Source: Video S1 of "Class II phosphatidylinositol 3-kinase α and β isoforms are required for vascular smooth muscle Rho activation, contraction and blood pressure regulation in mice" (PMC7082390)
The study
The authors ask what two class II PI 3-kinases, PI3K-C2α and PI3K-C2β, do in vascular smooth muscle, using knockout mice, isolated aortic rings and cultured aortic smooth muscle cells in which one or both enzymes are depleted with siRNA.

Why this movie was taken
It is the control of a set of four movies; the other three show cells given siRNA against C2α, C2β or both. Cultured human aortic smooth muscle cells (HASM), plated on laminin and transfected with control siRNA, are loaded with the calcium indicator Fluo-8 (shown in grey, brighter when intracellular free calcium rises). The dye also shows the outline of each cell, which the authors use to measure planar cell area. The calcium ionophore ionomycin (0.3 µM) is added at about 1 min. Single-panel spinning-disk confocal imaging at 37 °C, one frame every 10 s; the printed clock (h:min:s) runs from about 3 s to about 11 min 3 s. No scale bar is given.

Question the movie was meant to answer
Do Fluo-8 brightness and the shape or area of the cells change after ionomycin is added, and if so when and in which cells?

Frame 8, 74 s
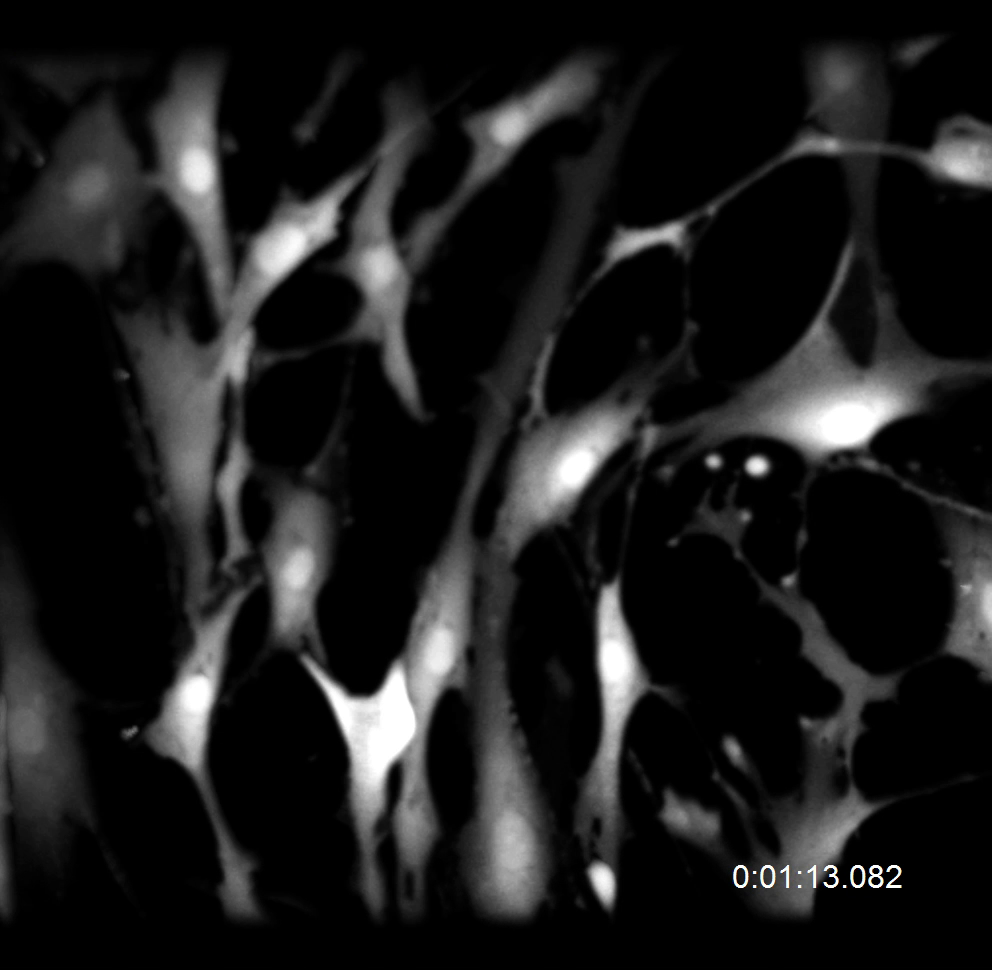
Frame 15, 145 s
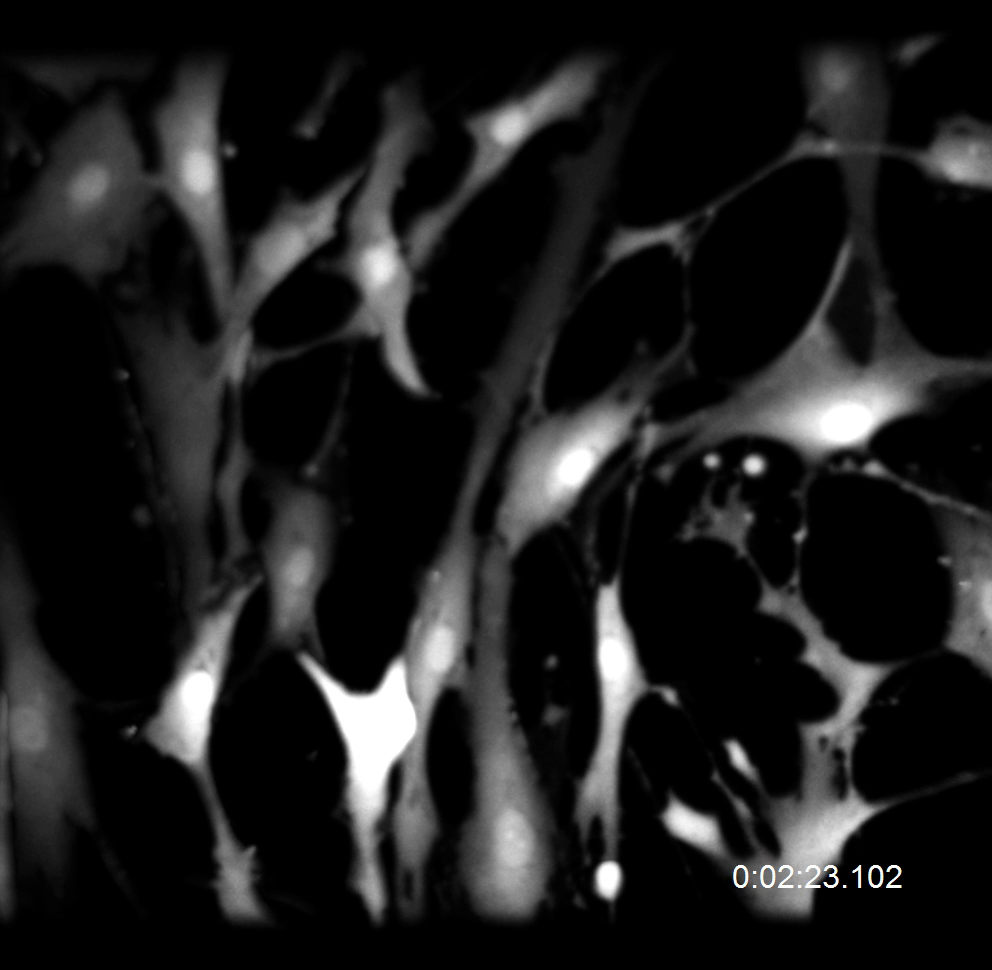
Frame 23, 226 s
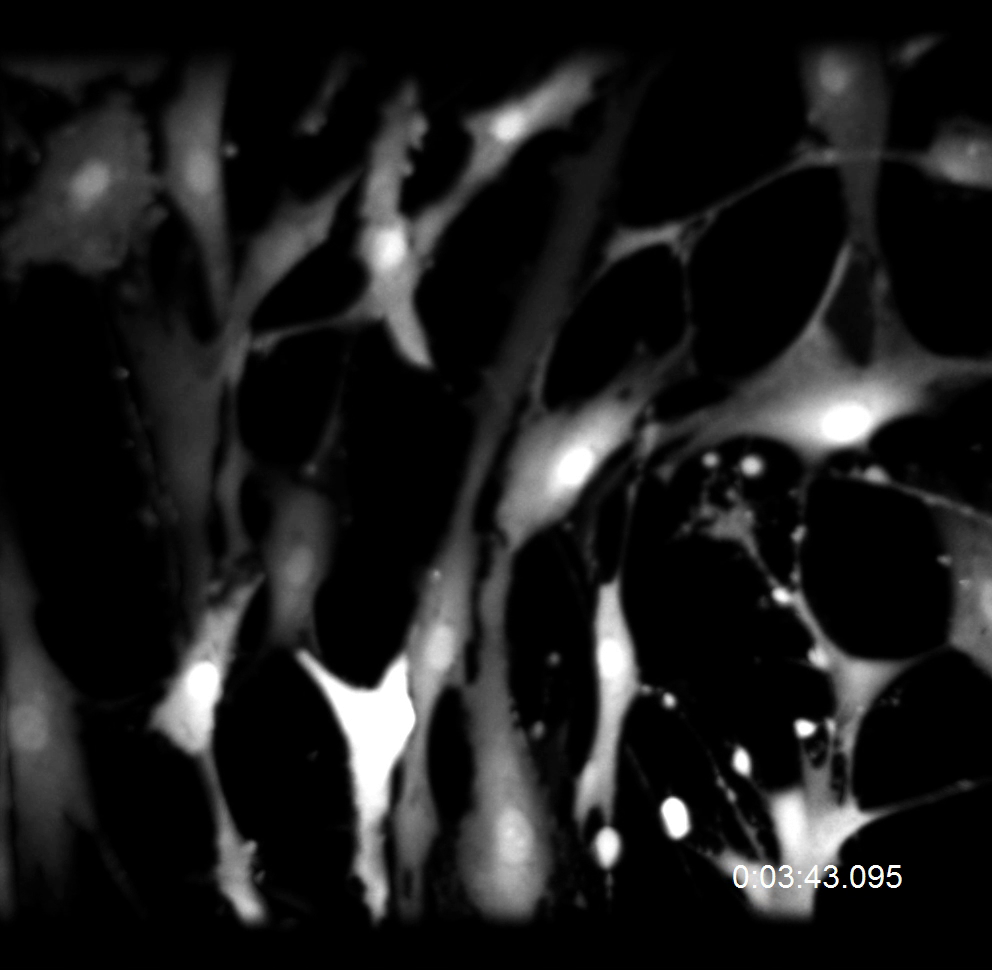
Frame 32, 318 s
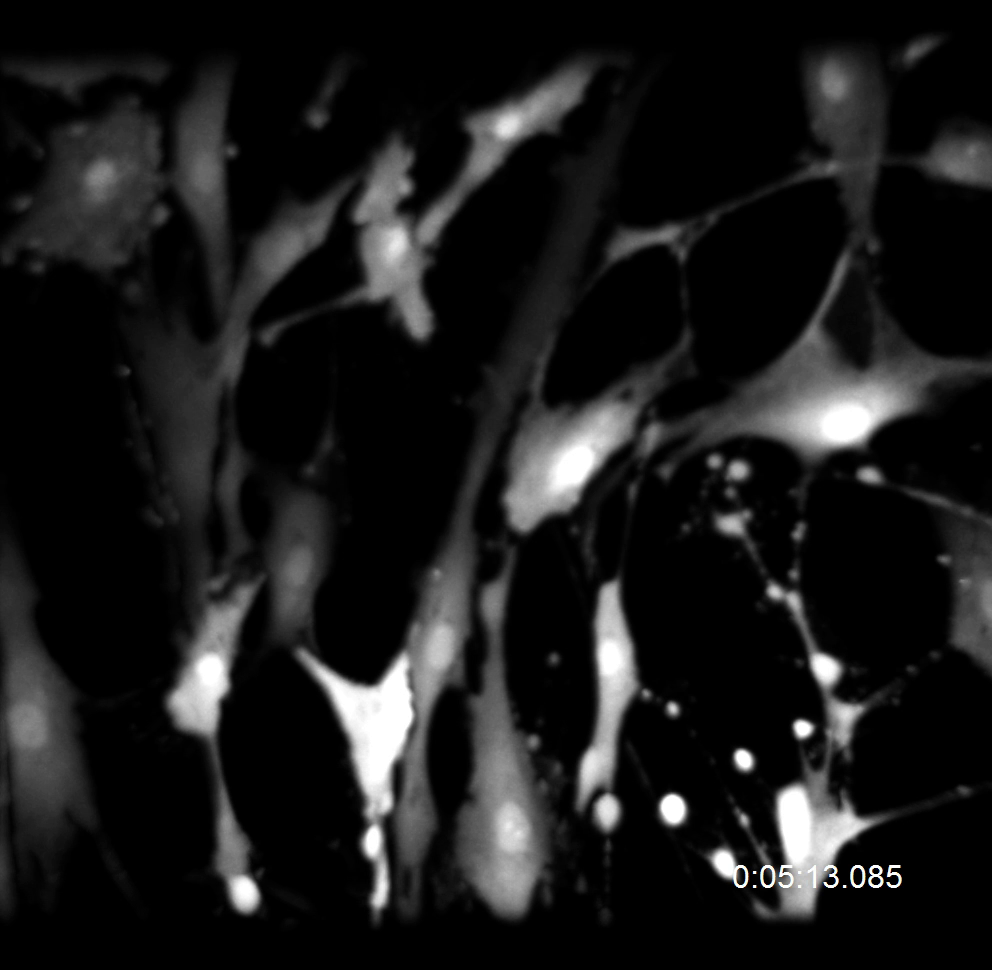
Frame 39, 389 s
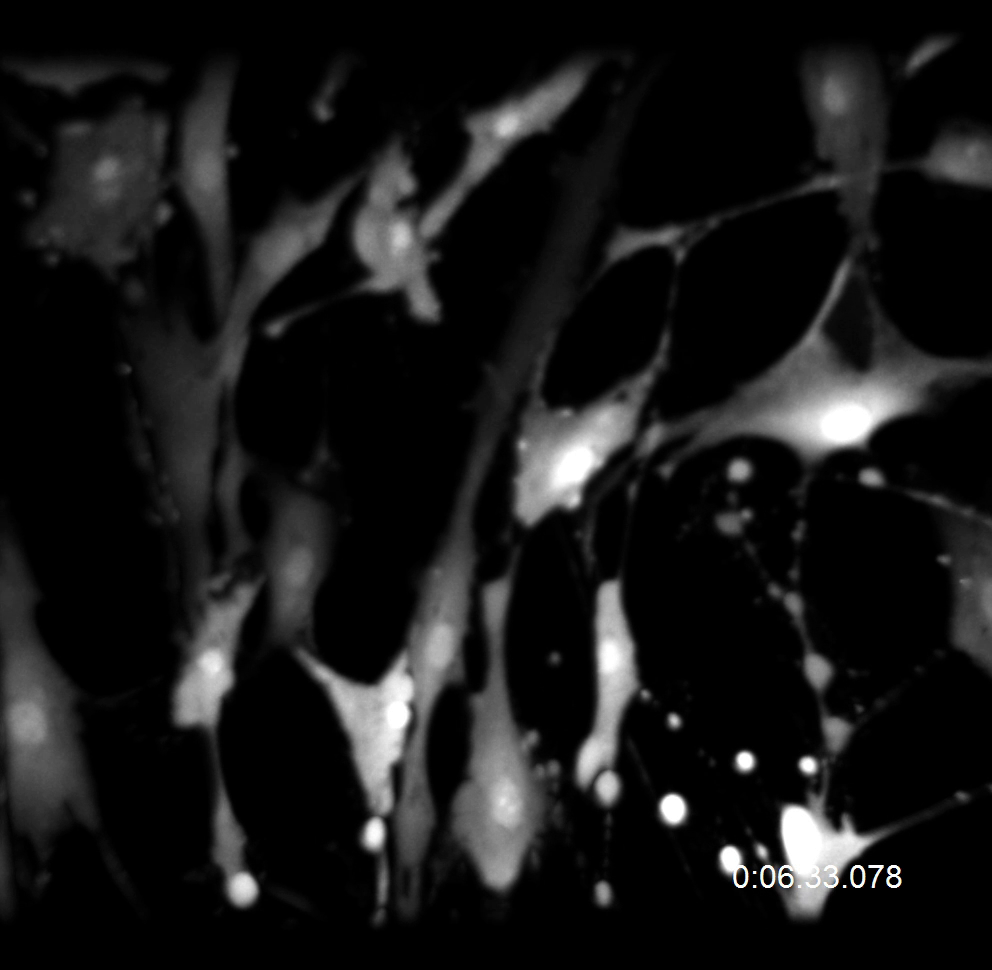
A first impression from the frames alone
Duration of the calcium signal, not its occurrence, separates cells that shorten from cells that stay spread. Seen: nearly all cells brighten by 74 s. Cells whose Fluo-8 falls most of the way back within two to four minutes keep their outlines, whereas most cells with a sustained signal shorten later. The signals diverge before most of the shapes do. Known: ionophore is often treated as a uniform clamp of calcium, with differences assigned to steps downstream. Inference: at 0.3 µM the cells' own clearance and entry still set their calcium, so population means of area could mix two response classes. The long, faint cell and the brightest-nucleus cell, sustained but spread, show that duration is not sufficient.

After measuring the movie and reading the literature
Muscle cells with lasting calcium often shrink later
In two of four movies of human aortic muscle cells given the same calcium-raising drug, cells whose calcium-dye signal faded within about 90 seconds mostly kept their outline (13 of 14), whereas about 60% of those whose signal stayed high (17 of 28) pulled in minutes later; the other two movies do not show this clearly and the cause is untested.

Ionomycin is often used as if it set calcium equally in every cell. This control movie shows otherwise: nearly all cells brighten soon after the drug, but by 90 s some have begun to lose the signal and others have not. In 23 segmented territories, those that kept it tended to lose more outline by about 400 s (rho -0.66, p 0.0007). Yet this does not split the cells into two classes. Nine of 15 sustained cells fell below 0.8 of their area at peak, against one of eight transient cells, which alone is Fisher p 0.074. Peak height did not predict shape.

Order matters, since a rounding cell is thicker and looks brighter. At +90 s the groups differ in signal (1.02 vs 0.43 of the rise) but not in area (0.99 vs 0.98), and the association holds, more weakly, in the 19 cells whose area had not yet changed (rho -0.50, p 0.03). Shape scoring from a shuffled montage agrees (11 of 12 reshaped cells sustained). Against it, the area result fades with high thresholds and is not significant with Otsu area, and four territories shrink too early to order cause and effect.

The C2α movie repeats it (8/13 against 0/6, p 0.018), although early area is as good a predictor there and its shape score is not significant. The C2β movie does not convincingly: four of eight transient cells shrink. With both enzymes depleted there is no association, and with only two sustained cells that movie cannot test one.

The source paper has the parts, not the link. Figure 6c shows traces and quantifies peaks; Figure 6b plots area alone. Figure 7b weakens the simplest mechanism: myosin light chain phosphorylation is over by 5 min, when much of the area loss is still to come, though MYPT1 phosphorylation and Rho activity last longer. The figure's control and C2α traces are mostly brief, while more than half of those movies' cells stay high at 3 min, so the two may not sample the same cells.

That sustained force needs sustained calcium entry and Rho-kinase sensitisation is known in aortic tissue (PMC3499395). New here is the cell-by-cell pairing under one ionophore dose, in two fields. Causality is untested: calcium-driven contraction, leak through damaged membranes and a shared cell state remain possible. Ending the signal at 60-90 s by chelation or washout, with a ratiometric dye and a membrane-integrity dye, would decide.

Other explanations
1. Shape change or membrane injury sustains the signal (about 25%). For: signal climbs to about 1.2 of its first peak as cells shrink, D, T, W and H later lose dye, light chain phosphorylation has ended by then, and D, M, T, W shrink by 90-110 s. Against: in the control the signal differs while area does not, and integrated fluorescence agrees. No injury marker was imaged.
2. A common cause, such as contractile phenotype, adhesion or ionophore uptake, sets both (about 25%). For: vascular muscle cultures are heterogeneous (PMC6449838); early persistence is slightly clustered (Moran I 0.04, p 0.03). Against: position, onset and peak height do not account for it. Not excluded.
3. Measurement artefact of thresholded area, dimming or saturation (about 10%). For: threshold dependence, weak Otsu area. Against: outline overlap, unsaturated cells and control shape score agree.
4. Chance or field effects: p about 0.001 in each of two movies, but cells of one field are not independent.

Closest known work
Nearest: PMC3499395 (opened), mouse aortic segments, where fast force follows a transient calcium influx and sustained force follows sustained influx with Rho-kinase sensitisation. Same principle; tissue, depolarisation, no cell-to-cell comparison. What is left as new: the cell-by-cell pairing of early signal persistence with later outline loss under one ionophore dose.
PMC7082390 (source, opened): same cells and drug, calcium and area shown separately.
PMC6449838 (passages opened): single-cell calcium duration and single-cell area loss in human vascular muscle cells with endothelin; separate histograms in the passages read, no ionophore.
PMC8419454 (passages opened): calcium and area in human vascular muscle with U46619, separately, area averaged per field.
PMC5183594, PMC11959149, PMC7817837: abstracts or openings only; sustained L-type contraction, depolarisation-induced Rho activation, calcium in blebs.
Searches cover titles and abstracts of open papers only.

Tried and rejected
Peak height, resting brightness, cell size and onset time: none predicts area in the control. Two clean classes: rejected, Fisher p 0.074 and 6/15 sustained cells spread. 'Transient cells always keep their outline': rejected, 4/8 shrink in C2β and 7/17 in double knockdown by the peak-referenced measure. Half-brightness threshold: no correlation; it measures the bright soma, but it is a real limit. Log-Otsu area: not significant in any movie. Fixed-core signal at 3 min: weak in the control, perhaps because shrinking cells leave the region. Fixed grey-level area (rho 0.87 with its loss in the control): not used, since dye brightness sets it. Pooled rho over 76 cells (-0.39): not relied on, conditions differ. Double-knockdown territory T: unusable calcium ratio.

